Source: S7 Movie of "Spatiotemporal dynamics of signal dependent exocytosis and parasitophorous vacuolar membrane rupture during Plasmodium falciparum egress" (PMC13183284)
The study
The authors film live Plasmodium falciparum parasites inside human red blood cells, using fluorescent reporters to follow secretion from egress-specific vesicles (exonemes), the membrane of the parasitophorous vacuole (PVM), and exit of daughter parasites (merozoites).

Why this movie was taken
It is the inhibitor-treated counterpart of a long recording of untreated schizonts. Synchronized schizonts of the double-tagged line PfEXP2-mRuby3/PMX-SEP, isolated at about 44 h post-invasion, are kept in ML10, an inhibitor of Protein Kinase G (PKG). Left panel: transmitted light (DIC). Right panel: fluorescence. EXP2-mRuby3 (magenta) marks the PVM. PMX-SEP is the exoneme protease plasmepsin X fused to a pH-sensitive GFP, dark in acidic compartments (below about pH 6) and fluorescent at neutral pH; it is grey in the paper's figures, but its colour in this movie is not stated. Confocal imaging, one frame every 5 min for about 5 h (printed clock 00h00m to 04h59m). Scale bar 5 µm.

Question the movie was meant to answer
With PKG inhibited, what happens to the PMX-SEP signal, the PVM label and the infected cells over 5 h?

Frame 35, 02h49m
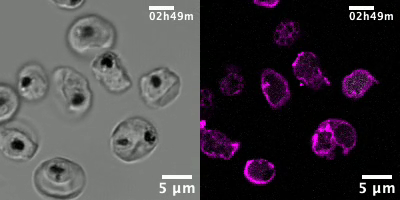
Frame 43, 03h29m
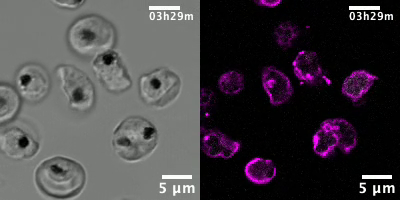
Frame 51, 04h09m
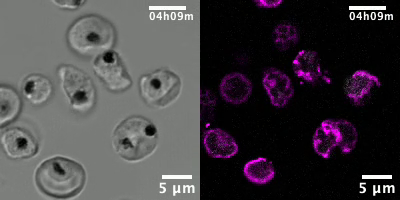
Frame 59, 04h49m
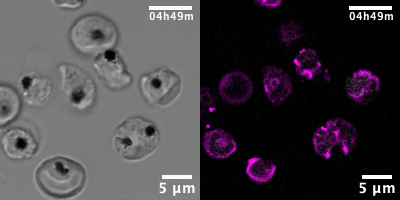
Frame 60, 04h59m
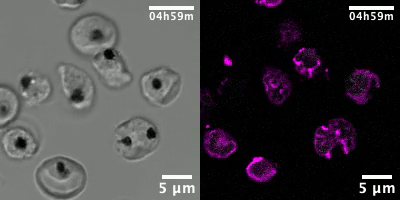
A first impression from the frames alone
Apparent inside-out order of exit under PKG block: host margin lost first, vacuole rounds and widens for about 50 min, then the EXP2 outline collapses without visible PMX-SEP. Seen: the host margin disappears between frames 48 and 49. EXP2 becomes a smooth, dim, closed ring that widens from about 4.8 to 6 µm. The body loses contrast at frame 59, and at frame 60 the ring is reduced to faint fragments, with a bright clump outside it. Known: normal egress needs PKG, and the vacuole breaks before the red cell within minutes. Inference: the host may have become leaky first, leaving the vacuole to swell osmotically and burst mechanically, or the parasite may have partly escaped ML10. Because PMX-SEP never rises, vacuole rounding and opening may be possible without detectable exoneme discharge. This is one cell in one optical plane.

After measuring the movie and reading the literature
One drug-blocked cell's outer outline failed before its vacuole
In one of eight malaria-infected red cells filmed under an egress-blocking drug, the red cell rounded and its outline vanished first, the parasite's vacuole then stayed closed and larger for about 50 minutes before its membrane label disappeared, and no daughter parasites were seen to come out; passive bursting is the likeliest but untested cause.

First the limits: this is 1 of 8 cells mostly in view, without a host-membrane dye, z-stack or viability marker. Bursting, osmotic swelling and death are inferences that this movie cannot test, and no second 5-h ML10 movie is available.

A malaria parasite normally leaves from the inside out: the vacuole rounds, its membrane breaks within about a minute, and the red cell opens minutes later (source paper). One untreated cell in S6 shows this: EXP2 fades while the red cell is intact and PMX-SEP is bright, then merozoites scatter.

One ML10-held cell shows the opposite order. Its red cell, pouched at first, rounds slowly. At frame 48 a complete rim 6.5 µm across surrounds the vacuole; at frame 49 the rim is gone. The vacuole shifts by almost 1 µm although the field neither moves nor defocuses. Its EXP2 outline becomes smooth and goes from 4.2 to 4.8 µm, then to 5.5 µm by frame 59. At frame 60 EXP2 falls by 87%, while body and hemozoin stay visible and clumped. PMX-SEP never rises, although the right-hand cell is clearly positive by the same measure.

Some measurements weaken this. In-plane EXP2 rose by about a quarter after frame 49, so part of the enlargement may be a changed optical section. Two neighbours dimmed at frame 60, by 28% and 17%, so focus may contribute to the loss. Host fits worked in few frames. Frame 60 is the last frame, and a brief or diluted SEP signal would be missed.

Passive lysis of a failing cell fits best (0.65). Partial escape from ML10 should bring SEP, fast rupture and free merozoites. Against lysis caused by ML10 ageing, published viability loss was generally small at 4 h, the time of this event, and noticeable at 6 h. Light damage could be the trigger.

The paper does not report it. Fig 5C and S4C-D show other ML10 cells intact at 300 min, and Fig 2, Fig 6, S2 and S6 Figs do not report it. The nearest opened paper, PMC3564835, describes swollen vacuoles extruded from haemolysed red cells after ionophore damage. What is left as new is a timed sequence in a single ML10-held cell. It is a caution that a round or opened vacuole need not mean egress signalling, not evidence of a second exit route.

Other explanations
1) Partial escape from ML10, true slow egress (0.10). For: smooth round vacuole, then EXP2 loss. Against: reversed order, ~50 min rather than the paper's ~1 min from rounding to rupture, no SEP, no dispersal by the last frame. One S6 cell shows normal order: EXP2 fades with red cell intact and SEP bright, then merozoites scatter. 2) Programmed PKG/exoneme-independent opening of the vacuole (0.05). For: no SEP detected. Against: a swollen exposed sac explains it; a pulse under 5 min or secreted SEP lost from a leaky vacuole would be missed. 3) Host not lysed but invisible as a pale ghost or moved out of plane (0.10). For: no host dye; faint halo in frames 52-58. Against: complete rim lost in one interval, field sharpness unchanged. 4) Enlargement and/or frame-60 EXP2 loss due mainly to optical section (0.10). For: in-plane EXP2 rises after frame 49; Right and Top cells dim at frame 60. Against: body and hemozoin stay sharp, target loses 87% versus at most 28% in six other cells.

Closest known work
Nearest: PMC3564835 (opened, passages). A23187-treated immature schizonts had swollen vacuoles frequently extruded from haemolysed erythrocytes, with development blocked. Same: host lysis, swollen exposed vacuole, no egress. Differs: calcium ionophore, glycophorin labelling shows the host membrane; no timed single-cell EXP2 sequence in passages read. Left as new: a timed sequence in one ML10-held cell with EXP2 and PMX-SEP. PMC7365400 (opened, passages): ML10-held schizonts lose viability and look bloated. Same: drug and 25 nM dose; differs: fixed smears, no membrane order. PMC2659444 (opened, passages): lysis model; no vacuole fate. PMC3649973 (opened, passages): 0 of >5,000 C1-treated schizonts showed SUB1 or AMA1 discharge; limited unprocessed SERA5 release. Same: PKG block; differs: bulk/fixed. PMC11731718 and PMC5824807: only abstract openings. Red-cell-first exit with E64 is recalled from memory and was not found by two searches.

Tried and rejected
Drift, refocus or splice at 48-49: not supported. Bleaching as the cause of frame-60 loss: not supported, one-interval 87% drop. Whole-field focus change at frame 60: cannot be the whole cause, but two neighbours dimmed, so not fully excluded. Lower-left neighbour as a repeat: EXP2 smooths at ~50-54 but its outline persists. S1 folded cell as a repeat: no. Mis-centred SEP control in a check replaced in a check. Conservation of EXP2 during enlargement: failed, signal rose by about a quarter, which weakens a simple swelling reading. Host-rim fits in frames 40-47 and 50-60 of a check sit at or near the lower search limit and are not used.

